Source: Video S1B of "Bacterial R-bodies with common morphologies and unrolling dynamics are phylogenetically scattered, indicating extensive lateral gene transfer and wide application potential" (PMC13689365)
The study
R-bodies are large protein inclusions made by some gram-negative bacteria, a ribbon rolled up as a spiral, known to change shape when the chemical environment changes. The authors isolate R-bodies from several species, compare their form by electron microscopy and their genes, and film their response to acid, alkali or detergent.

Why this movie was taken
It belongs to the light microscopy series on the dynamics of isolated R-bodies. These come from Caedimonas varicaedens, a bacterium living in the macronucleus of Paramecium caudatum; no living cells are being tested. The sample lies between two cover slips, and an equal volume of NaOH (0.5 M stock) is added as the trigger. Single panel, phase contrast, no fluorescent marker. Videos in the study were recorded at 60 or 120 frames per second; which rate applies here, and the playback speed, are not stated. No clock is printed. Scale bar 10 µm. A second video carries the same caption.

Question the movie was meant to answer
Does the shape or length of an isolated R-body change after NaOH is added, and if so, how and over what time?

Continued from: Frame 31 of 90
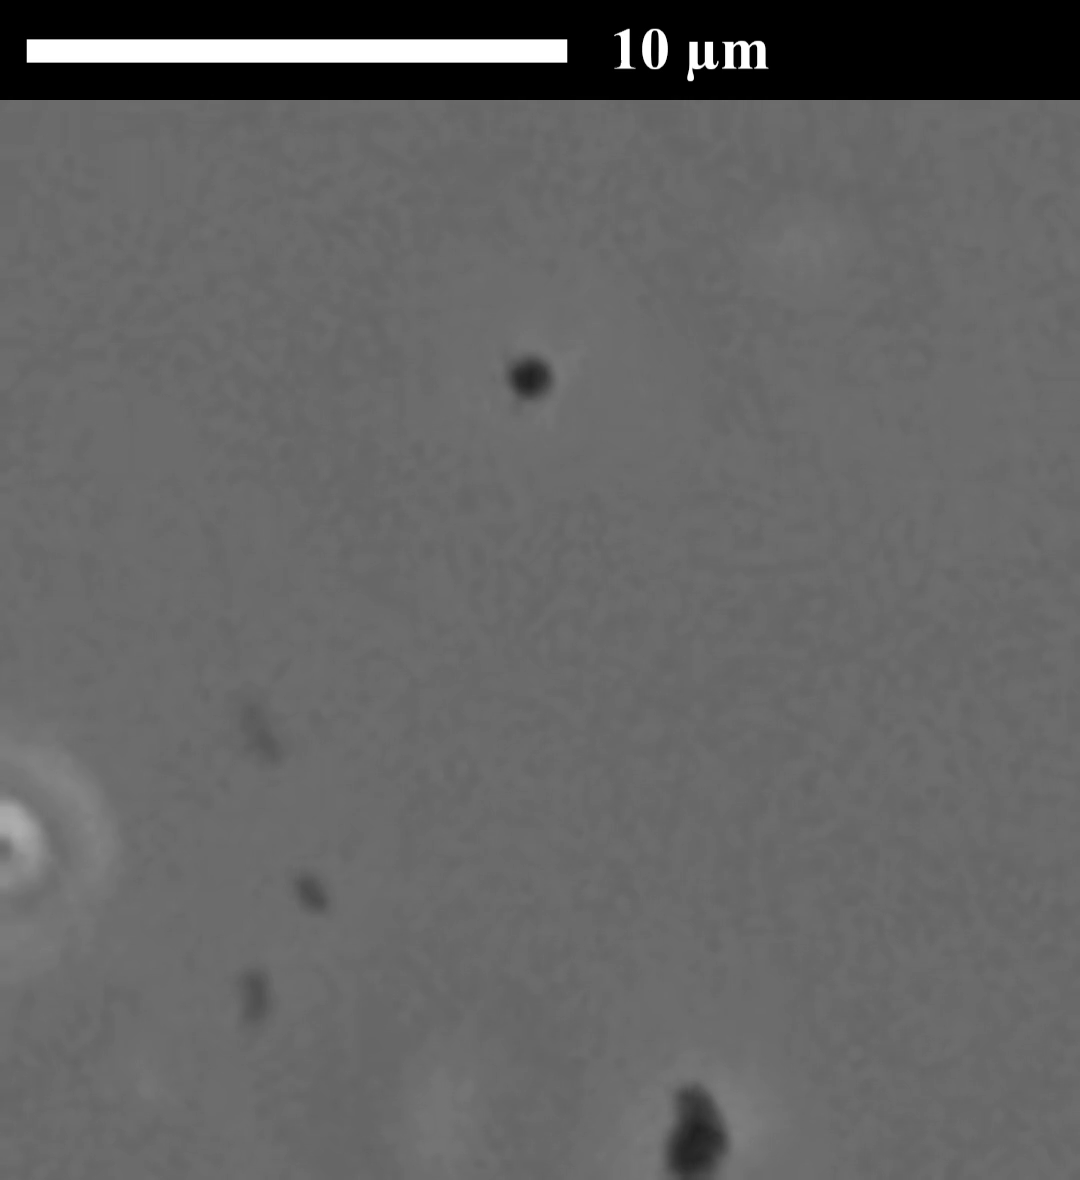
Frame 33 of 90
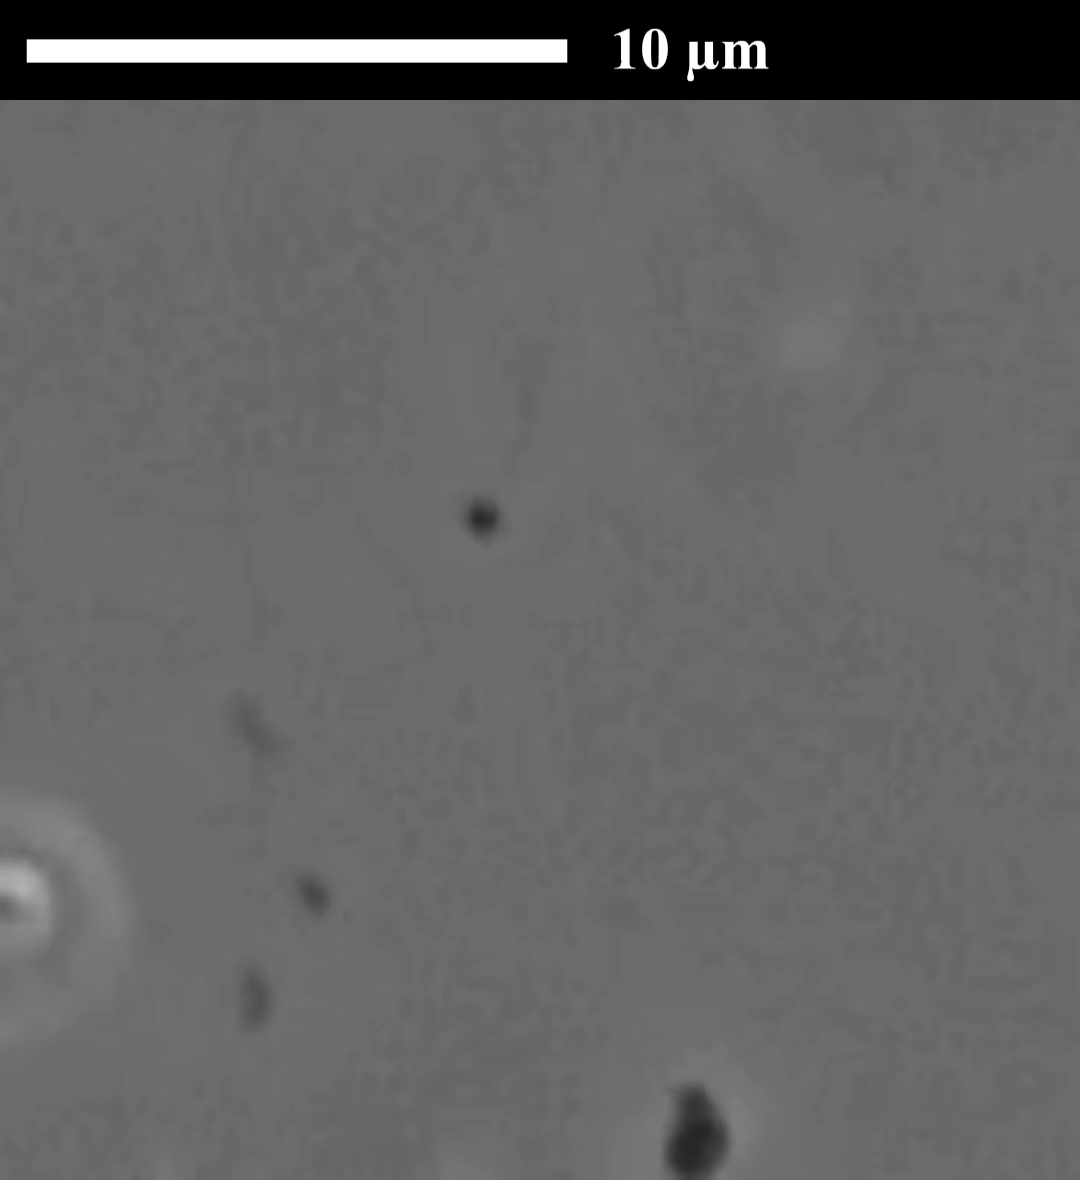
The round R-body has probably just sprung open, the first sign that this ribbon can respond to alkali. Its dense part abruptly lies about 2.8 µm from where it had sat motionless, and it is smaller, about 0.65 µm across instead of 0.8. A very faint, thin streak trails back toward the old position, as expected if the ribbon has paid out as a pale tube or strip and the remaining coil sits at the leading end.

Almost all the displacement falls within about one frame step, where the body shows as two half-dense images, probably blended exposures. The flow carries particles only about 0.8 to 0.9 µm per frame on a different course, and the dense part then nearly stops, so simple detachment and drift explain this poorly. Release of stored strain fits better, although the streak is close to the noise.

The other bodies stay compact, so their earlier paling did not mark them as first to open. Local alkali or trigger threshold may differ among them.

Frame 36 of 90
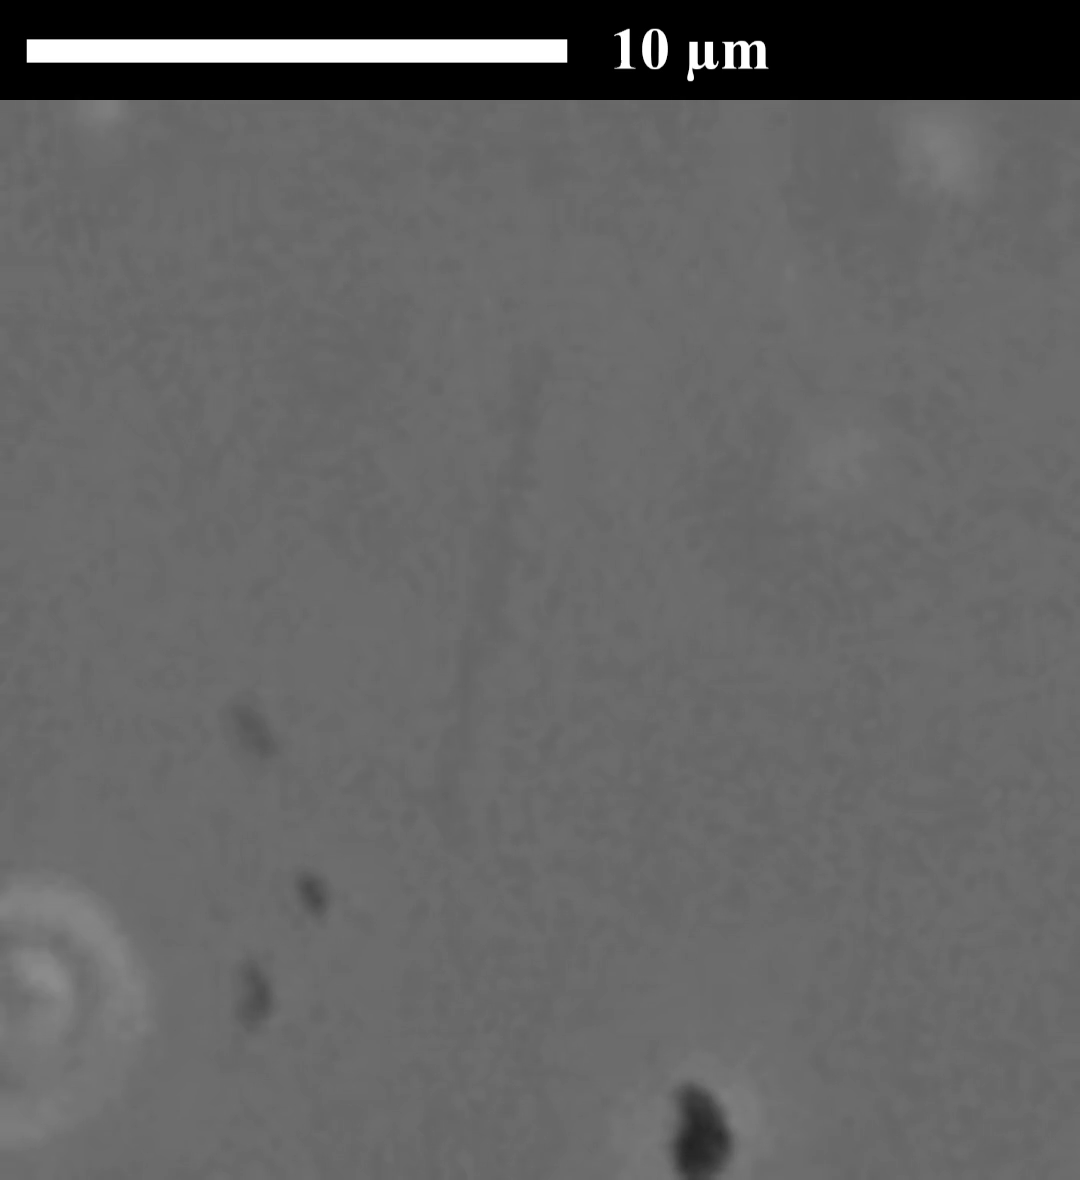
The round R-body has now opened into a pale, nearly straight tube or strip about 9 µm long, more than ten times its rolled diameter, which confirms the previous note's tentative reading. Its far end stays close to where the coil originally sat, probably anchored to the glass, while the dense remnant travelled at the leading end. After a near-pause the remnant shrank and faded, and a faint second image of it appeared about 1.7 µm ahead, probably the next burst caught within one exposure. The leading end then lay nearly 4 µm farther on, marked by a small dark spot, and advanced about 2 µm more by this frame, in which the spot is not distinct.

Protein once stacked in many layers is now spread along the ribbon, so it retards light far less. The tip outran the liquid, at about 0.8 µm per frame, so stored strain probably drove unrolling while flow may have helped orient it. If these are consecutive camera frames, opening took about 30 to 70 ms.

The other bodies remain compact, so opening is not synchronous. Alkali is the likely trigger, though local pH is unseen.

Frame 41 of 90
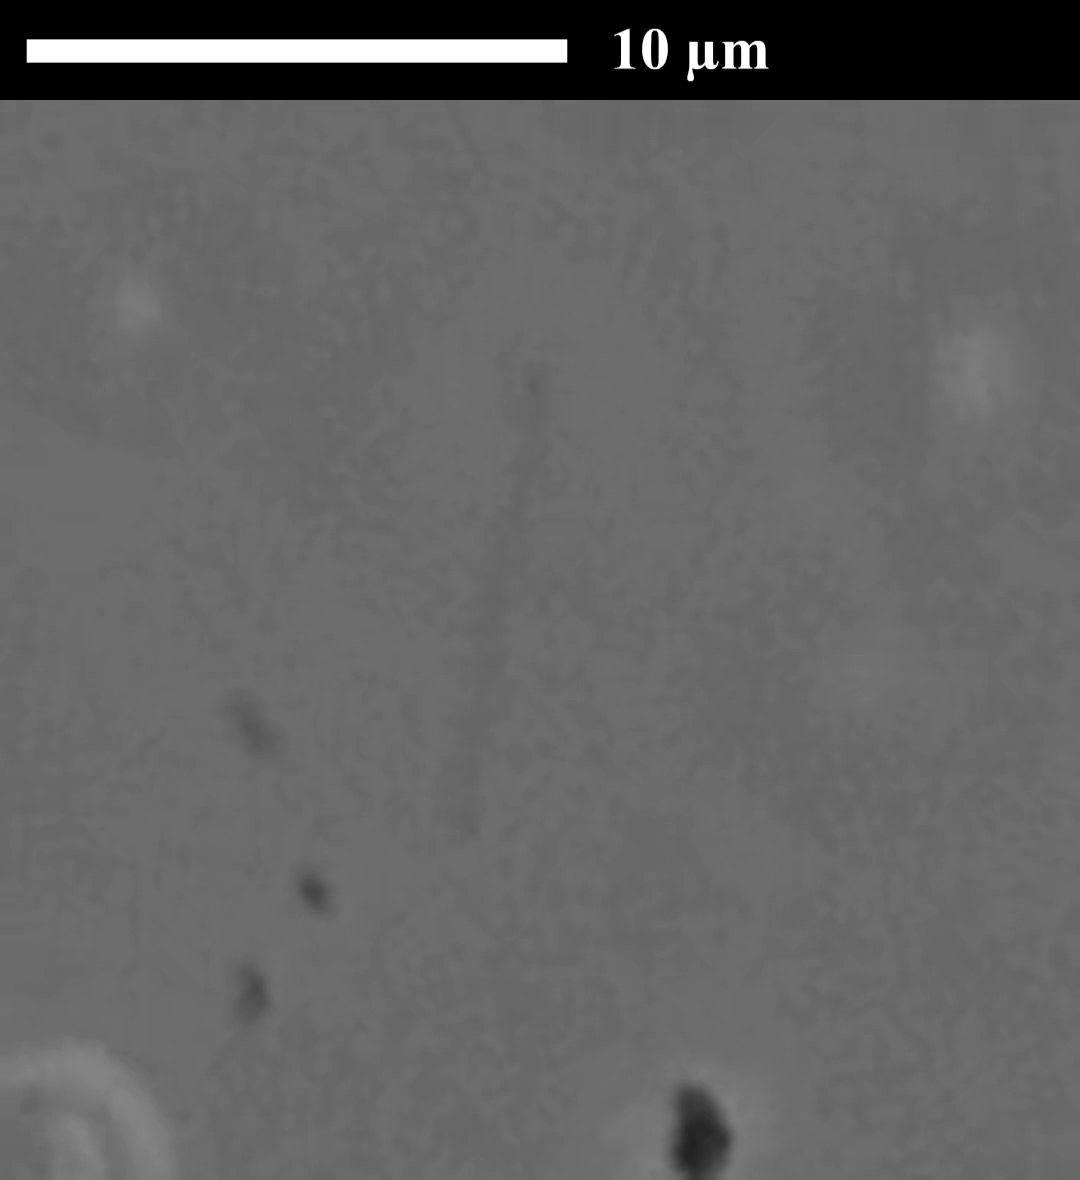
The opened R-body has stopped lengthening and keeps its extended form, so fast unrolling has given way to a stable state in this chemistry. It measures about 9 µm throughout. The slightly shorter look now lies within the error of locating such pale ends, and does not show rewinding. The ribbon has probably released most of its stored strain, but five frames, 40 to 80 ms if consecutive, cannot show whether opening is permanent.

Flow continues at about 0.7 to 0.8 µm per frame, yet the coil-site end holds its place to within about 0.5 µm, which supports anchorage there. The free end shifts by about 0.2 to 0.3 µm, toward the flow direction. A small dark spot marks the free end again, where the dense remnant was last seen, so the last inner turns of the ribbon may still be tightly curled there. A weaker spot at the coil-site end is close to the noise.

The other bodies stay compact, with only small changes in tilt and contrast.

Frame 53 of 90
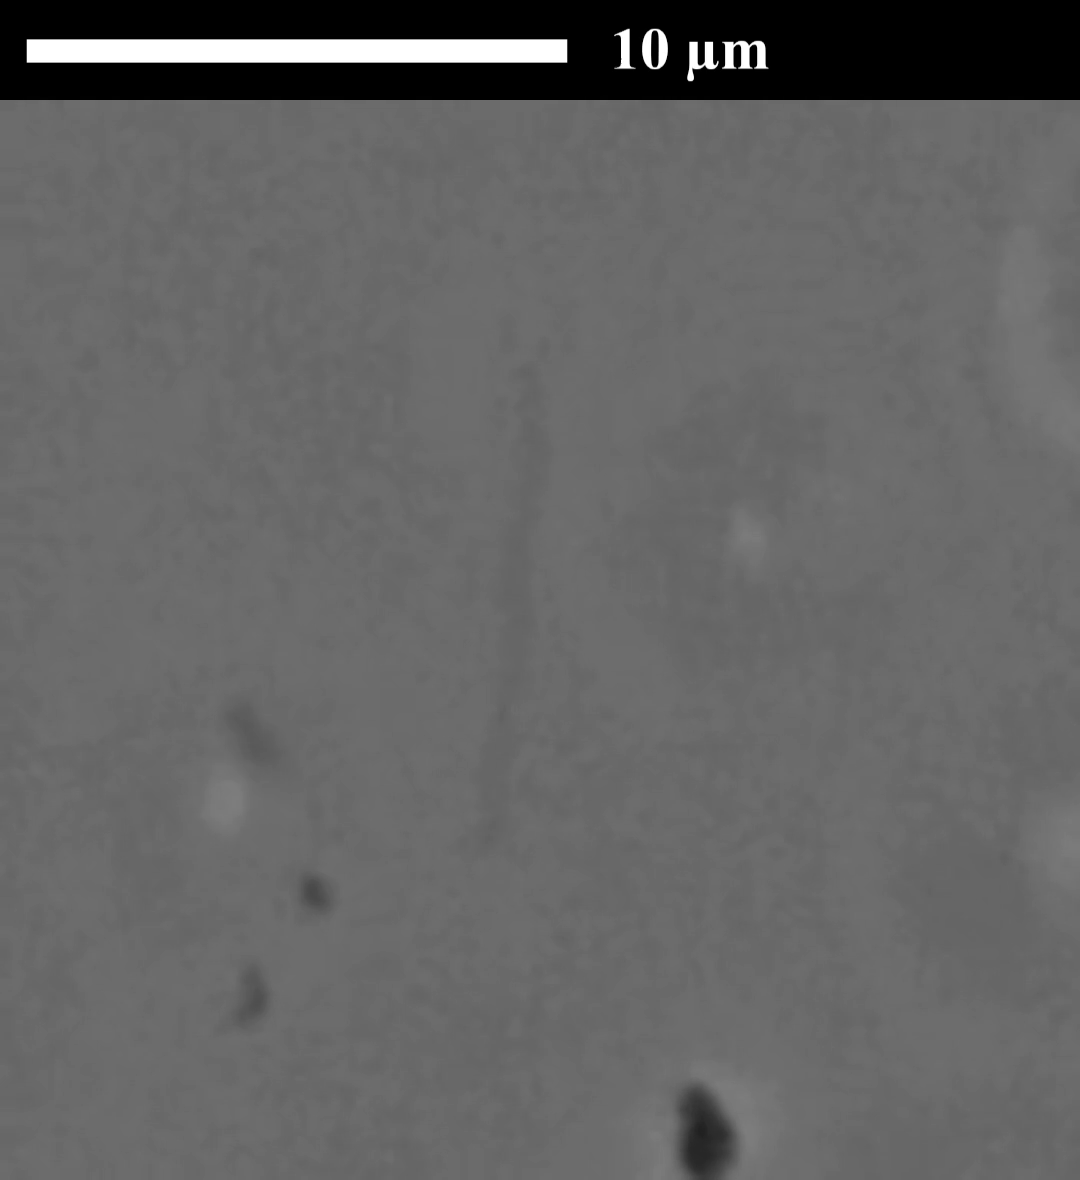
The opened R-body stays extended, and it now behaves as a fairly stiff, tethered filament turning toward the flow. Its downstream end drifts sideways by about 0.5 µm, in one direction but unevenly, while its upstream end, near the original coil site, hardly moves. Because the particles passing it travel in the direction of that swing, drag on an anchored ribbon explains the turn better than continued unrolling. Its length holds at about 9 µm with no sign of rewinding, so the unrolled state is stable for a further 0.1 to 0.2 s if these are consecutive camera frames.

The small dark spot at the downstream end persists, though it is faint in single frames. It keeps its place at the tip as the ribbon turns, so it is probably part of the protein, perhaps a few inner turns that never opened.

The other bodies remain compact although flow continues at nearly 0.8 µm per frame. Probably their exposure to alkali or their trigger threshold differs, or some are not intact R-bodies.

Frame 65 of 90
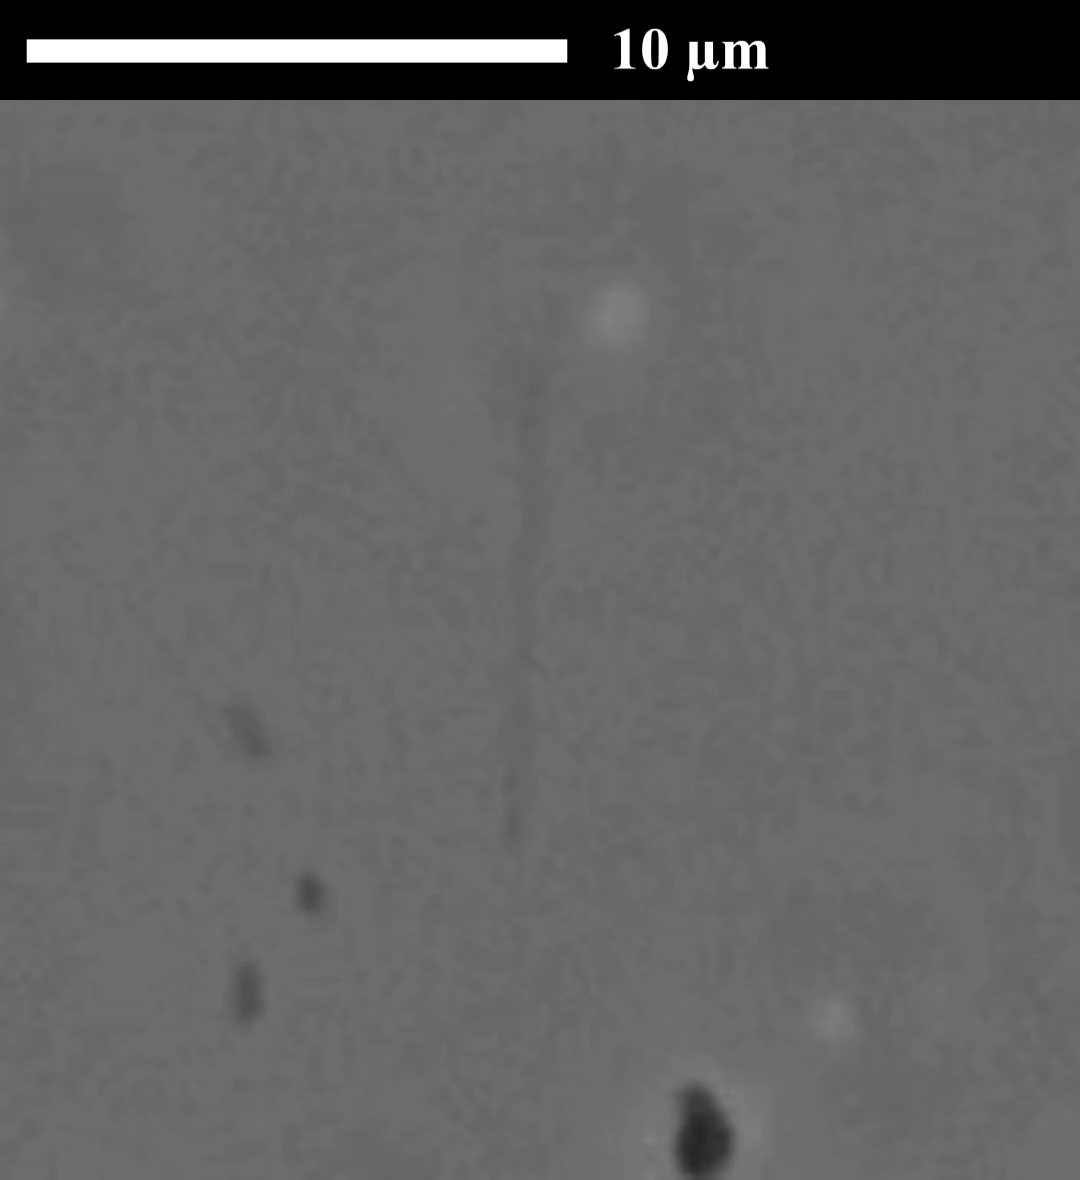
The opened R-body remains unrolled and keeps turning slowly toward the flow, with no sign of rewinding. Its length stays near 9 µm, so the extended form has now lasted about 30 frames since opening, roughly 0.25 to 0.5 s if these are consecutive camera frames. The downstream end swings about 0.5 µm, mostly between frames 56 and 60, and then holds, while the upstream end barely moves.

The turn thus continues to come in steps with pauses. The ribbon still lies roughly 12° off the course of the particles, although they travel about 9 µm, its own length, over this interval. A freely pivoting filament in that flow should probably have aligned further, so the ribbon may stick to the glass at intervals or lie in slower liquid near it.

The dark spot at the downstream tip becomes about twice as dense as the ribbon behind it and stays small. This strengthens the reading of a compact remnant of the coil at the travelling end, so unrolling may be nearly but not fully complete.

The other bodies stay compact. The curved one straightens without lasting growth, again fitting rocking. Continued exposure has not yet made them open, so the response remains confined to one R-body.

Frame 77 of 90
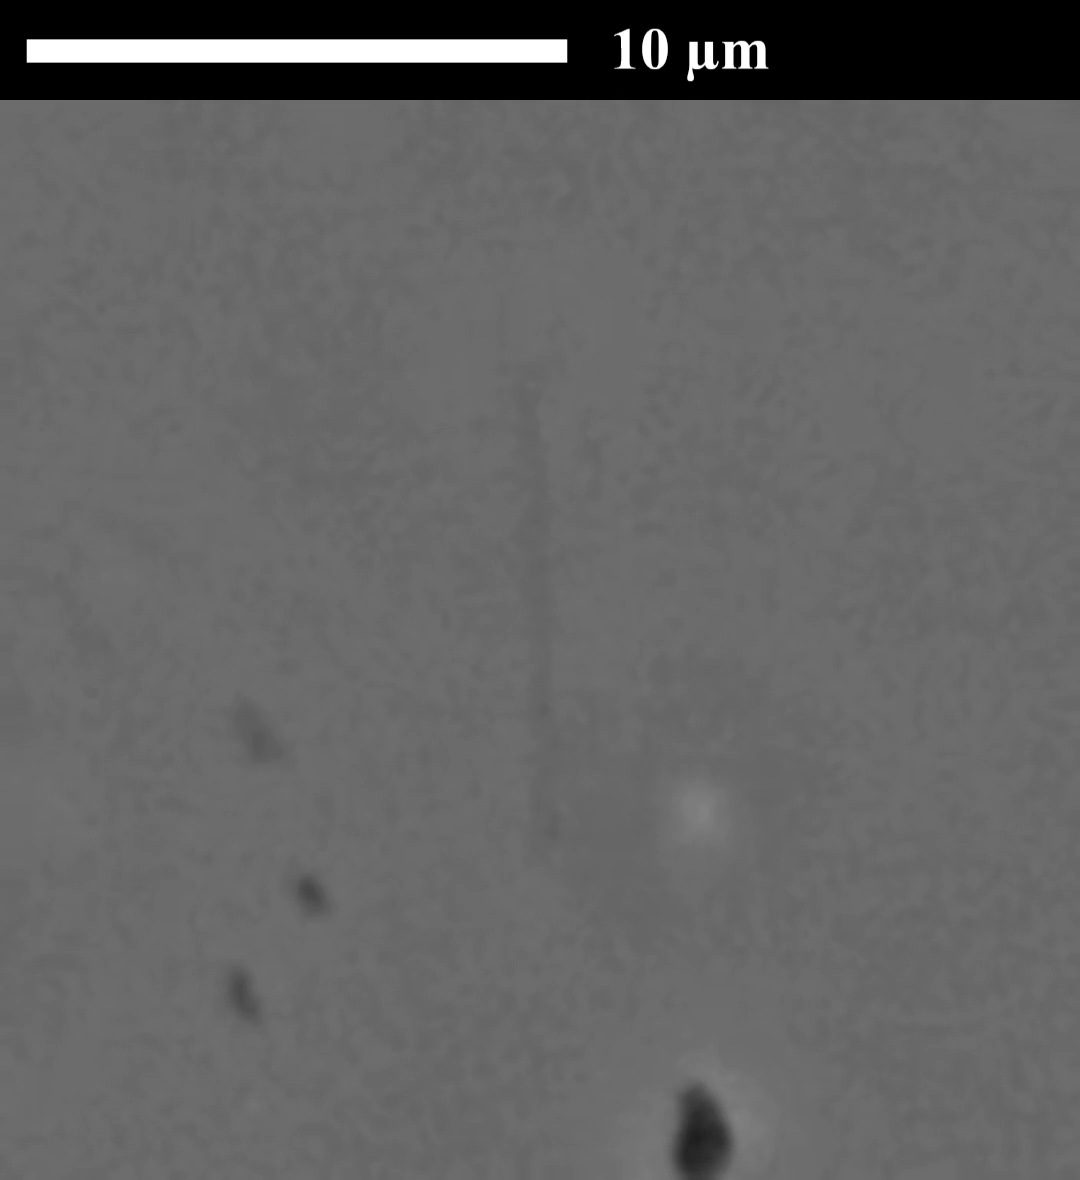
The opened R-body stays extended and turns further toward the flow, pivoting about its upstream end near the original coil site. Its downstream end swings about 0.6 µm in one direction, creeping at first and moving a little faster after frame 71, while the upstream end shifts by no more than about 0.2 µm. The ribbon now lies roughly 7° off the particles' course instead of 12°, so drag on a tethered, fairly stiff structure remains the best explanation. This steady turning weakens my suggestion of stepwise sticking; slow liquid near the glass could by itself delay alignment.

Its length holds near 9 µm with no rewinding about 43 frames after opening, roughly 0.35 to 0.7 s if these are consecutive camera frames. The extended ribbon is therefore stable here on this timescale, though reversibility is untested without a return to lower pH.

The smaller bodies only change slant, and the large mass is unchanged. None opens as another 9 µm of liquid passes.

